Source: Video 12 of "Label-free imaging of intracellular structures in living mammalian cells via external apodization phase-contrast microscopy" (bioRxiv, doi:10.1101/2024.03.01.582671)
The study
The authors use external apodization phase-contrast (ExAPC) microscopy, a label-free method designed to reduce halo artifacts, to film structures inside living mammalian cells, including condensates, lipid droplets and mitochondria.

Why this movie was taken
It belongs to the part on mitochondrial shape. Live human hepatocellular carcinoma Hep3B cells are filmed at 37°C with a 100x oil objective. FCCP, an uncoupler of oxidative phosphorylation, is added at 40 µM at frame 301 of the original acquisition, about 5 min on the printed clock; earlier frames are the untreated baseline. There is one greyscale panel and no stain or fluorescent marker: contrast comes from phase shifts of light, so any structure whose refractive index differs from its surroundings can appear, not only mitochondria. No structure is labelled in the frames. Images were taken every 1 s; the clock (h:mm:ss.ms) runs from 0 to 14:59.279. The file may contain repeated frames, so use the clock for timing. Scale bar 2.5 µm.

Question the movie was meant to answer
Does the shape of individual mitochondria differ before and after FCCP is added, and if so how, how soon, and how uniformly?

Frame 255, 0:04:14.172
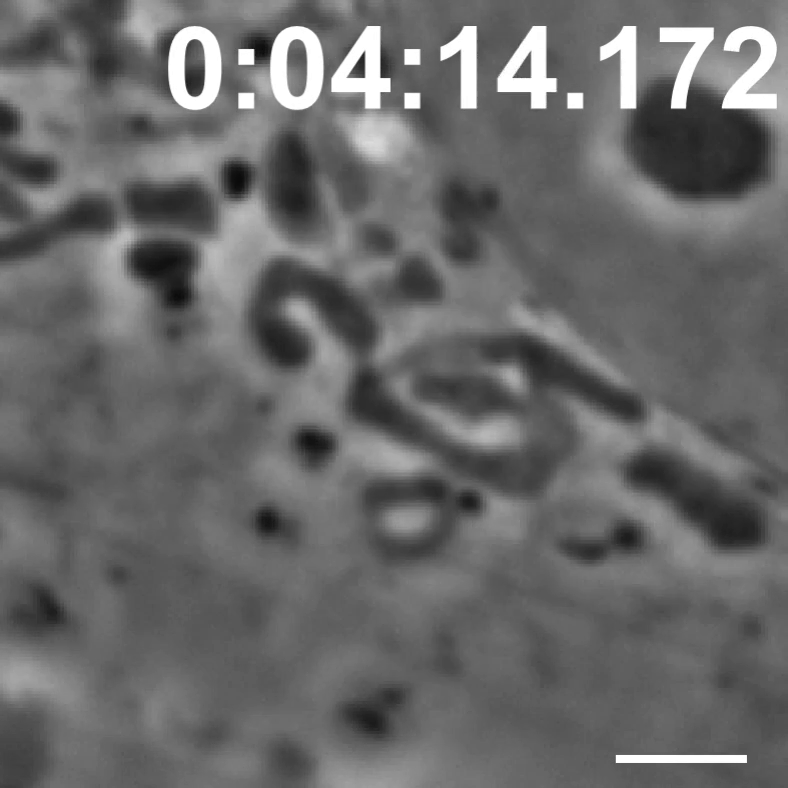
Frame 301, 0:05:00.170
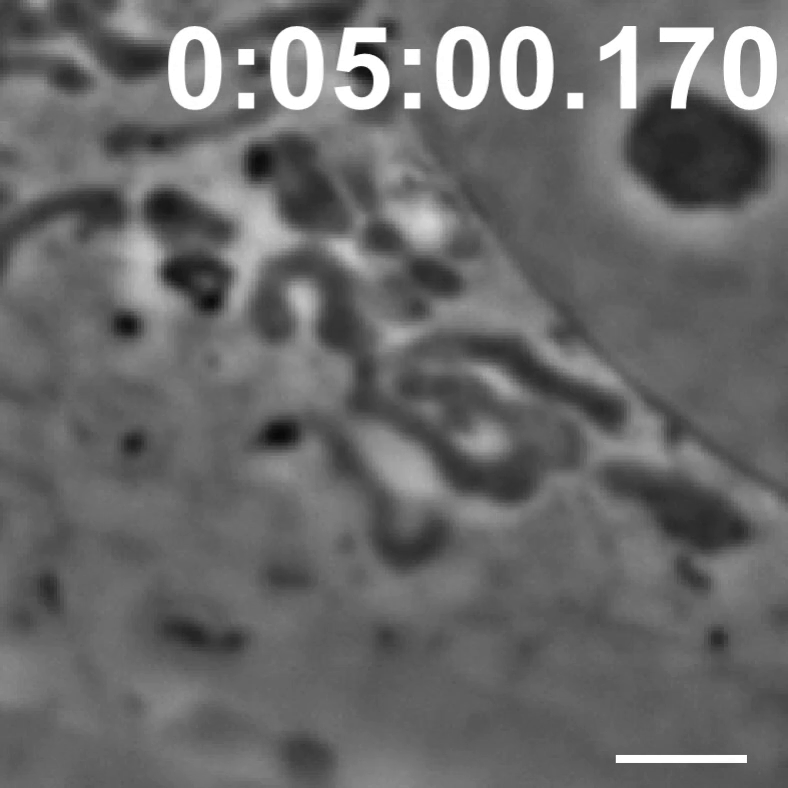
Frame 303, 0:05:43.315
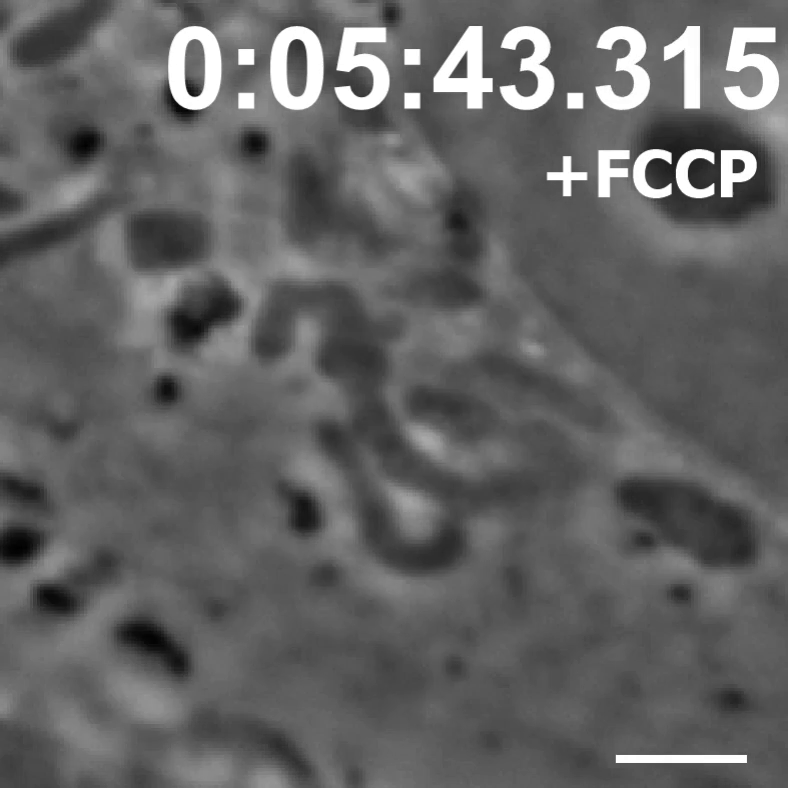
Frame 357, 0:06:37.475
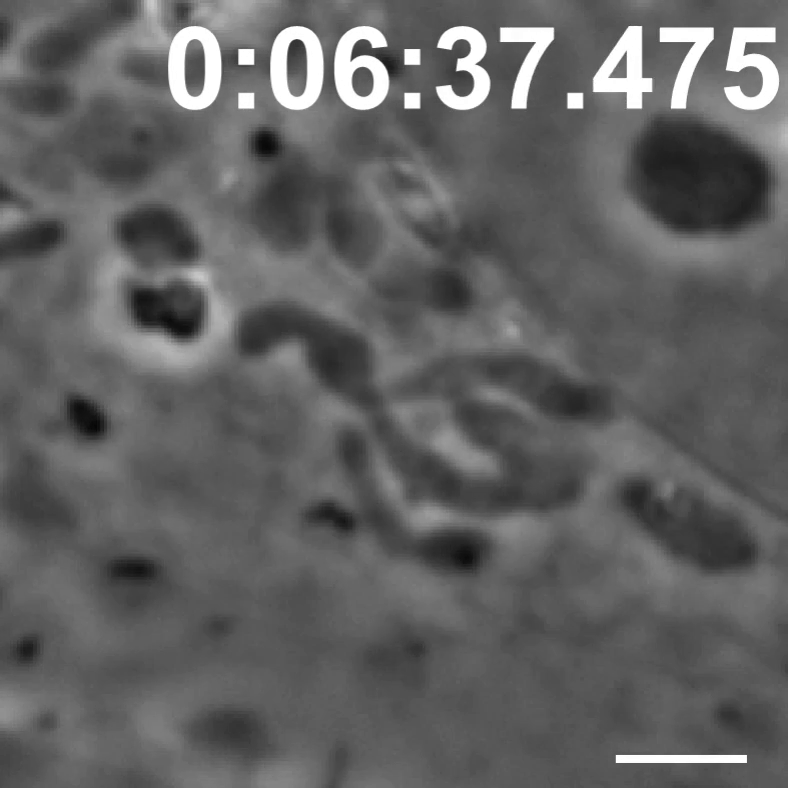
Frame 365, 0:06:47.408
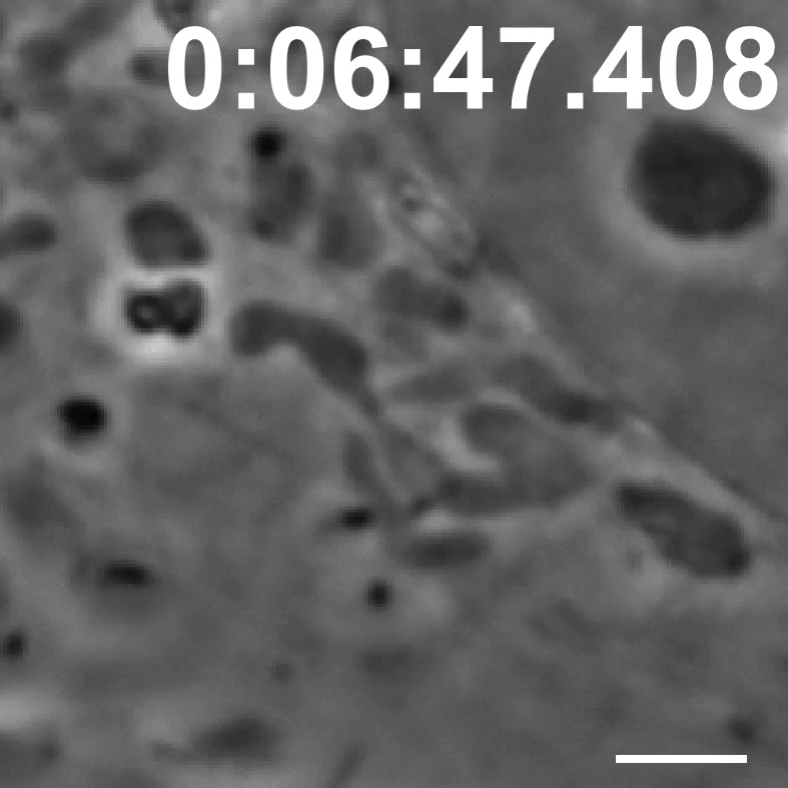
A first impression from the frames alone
Thick mitochondria may round at nearly constant volume, while a thin tubule ends too wide for that. Seen: the compact mitochondrion goes from a brick of about 1.7 x 1.1 µm (4:04-4:14) to a body of 1.2-1.4 µm. The upper one goes from about 2.2 x 1.1 µm to a disc of 1.5-1.7 µm. The long tubule goes from about 2.7 x 0.8 µm (8:25) to an oval of about 2.4 x 1.4 µm, then a disc of about 1.8 µm. Inference from rough eye measurements: if the first two start as cylinders, constant-volume spheres would be about 1.4-1.5 and 1.6 µm wide, so their widening needs no swelling. The tubule's constant-volume sphere would be only about 1.3-1.4 µm, so it must have flattened, swollen or gained material. Against simple rounding, the upper one also looks paler, although a sphere would be optically thicker than the starting rod; shade-off in phase contrast could contribute. Two outcomes in neighbouring mitochondria would refine the summary's 'swelling or lost support'.

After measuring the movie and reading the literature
Thin mitochondrion likely became a dish, not a ball
After an uncoupler was added to one cell, two thick mitochondria rounded with at most a small apparent gain in volume, while one thin mitochondrion spread into a wide, pale-centred shape and later looked rod-like again, which fits a flattened or dented body, perhaps also somewhat swollen, better than a simple swollen ball.

No 3D data, membrane marker or vehicle control exists here, so whether these mitochondria gained volume cannot be settled. What can be tested is whether flat outlines require it.

Three mitochondria in one cell were followed. With one edge rule, and assuming each is round in cross-section, the two thick ones change apparent volume by only x1.17 and x1.16 when they round. The first falls within its own spread; the second does not overlap its two baseline frames, so slight swelling remains possible. Both are weak tests: they changed outline before the drug, and the comparison crosses a 43 s gap with refocusing.

The tubule differs. As a rod it is 0.73 µm wide; between frames 503 and 515 it becomes an oval of about 2.2 x 1.5 µm, which would mean x2.3 in volume if it were solid and round. The reader's contrast between thick and thin is therefore confirmed as geometry, for 2 and 1 mitochondria.

The oval is probably not solid and round. Its centre is pale in 5 of 5 measured frames from 525 to 589 (0.34-0.65 of peak contrast), against 0.79-0.95 in the compact neighbour. It shows half-moon and bowl outlines. In one episode, frames 779-785, it looks rod-like again, with an implied volume of 1.7-1.8 µm3 rather than 2.4-3.1. A flattened or dented body that bends or turns would do this; a swollen sphere would not.

Several measurements cut the other way. The returned rod is about 1.5x the original, so some swelling or added material is quite possible. The pale centre fades at frames 649 and 809, and the near-round upper body also pales centrally late on. The half-moon lies against a neighbour. Integrated contrast is steady on average but varies by about a third, and could not detect water uptake anyway. The decisive change happens beside the granule pair, so continuity is inferred.

In Video 13, U-2 OS tubules about 0.4 µm wide give pale, rim-dark bodies; one could be measured, and it remained joined to tubules. Sampled frames of one untreated Hep3B movie show only transient broad regions.

The source paper reports string-to-globular change and variation, and outlines these bodies in Fig. 6J-L, without geometry. The dish or cup form is already known: PMC5762872 showed by 3D electron microscopy that CCCP makes discoid and vase-shaped mitochondria and argued against simple swelling. What is left is a small, label-free case in which end shape tracked starting width in 3 of 3 mitochondria, and one looked rod-like again: a hypothesis for z-stacks.

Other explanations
(a) Swelling explains the tubule without flattening: 25%. For: returned rod x1.5; both thick bodies x1.16-1.17 under the same rule; PMC5762872 cites increased FCCP diameters and volumes. Against: x1.5 falls short of x2.3, pale centre, return to rod. Integrated contrast CANNOT separate this from flattening, because water uptake leaves dry mass unchanged.
(b) Material gained by fusion, or a different mitochondrion, during 503-513: 10%. For: the rod's right half is hidden by the granule pair and halo, and the returned rod is larger. Against: the left end appears continuous; integrated contrast shows no jump beyond its noise.
(c) Tilt or focus: 5% for the tubule, whose starting width is 0.73 µm in 3 of 3 rod frames. For the 2 thick bodies it is a serious limit: changes of x1.16 are within outline and baseline variation and cross a 43 s gap with refocus.
(d) True ring by self-fusion: low; pale spot opens and closes, and PMC5762872 found few through-holes.

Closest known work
Nearest: PMC5762872 (opened). Same: uncoupled (CCCP) MEF/HeLa mitochondria shorten within minutes, without fission, into pale-centred bodies that 3D electron microscopy shows to be discoid, curved or vase-shaped; it argues against simple swelling and discusses stomatocyte shapes. Left as new: label-free, FCCP, Hep3B; neighbours compared by starting width (n=3); one body seen rod-like again.
PMC12914761 (opened): published version of the source.
PMC13192729 (opened): dark-field scattering as matrix-volume readout, includes FCCP; no shape geometry in the passages read.
PMC12211560 (opening only): model of sphere-tubule shape from membrane area difference.
PMC4247758 (opening only): mitochondrial spheroids.

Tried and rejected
Mixing edge rules: my first comparison used slice widths for rods but outlines for ovals, and slice widths with misplaced midlines for the thick bodies gave lower starting volumes (compact 0.72-1.10, upper 0.62-1.46 µm3), which would have implied larger swelling; replaced by one rule with centred midlines. Integrated contrast as a swelling test: conserved either way. Outlines that failed: upper body at 247, 265, 293, star-shaped rod outlines, dark reference at 491 and 711, U-2 OS lower body at 521 and 581. Rod frames 493-497 are shortened by granule halo. Frames near 367 are out of focus.

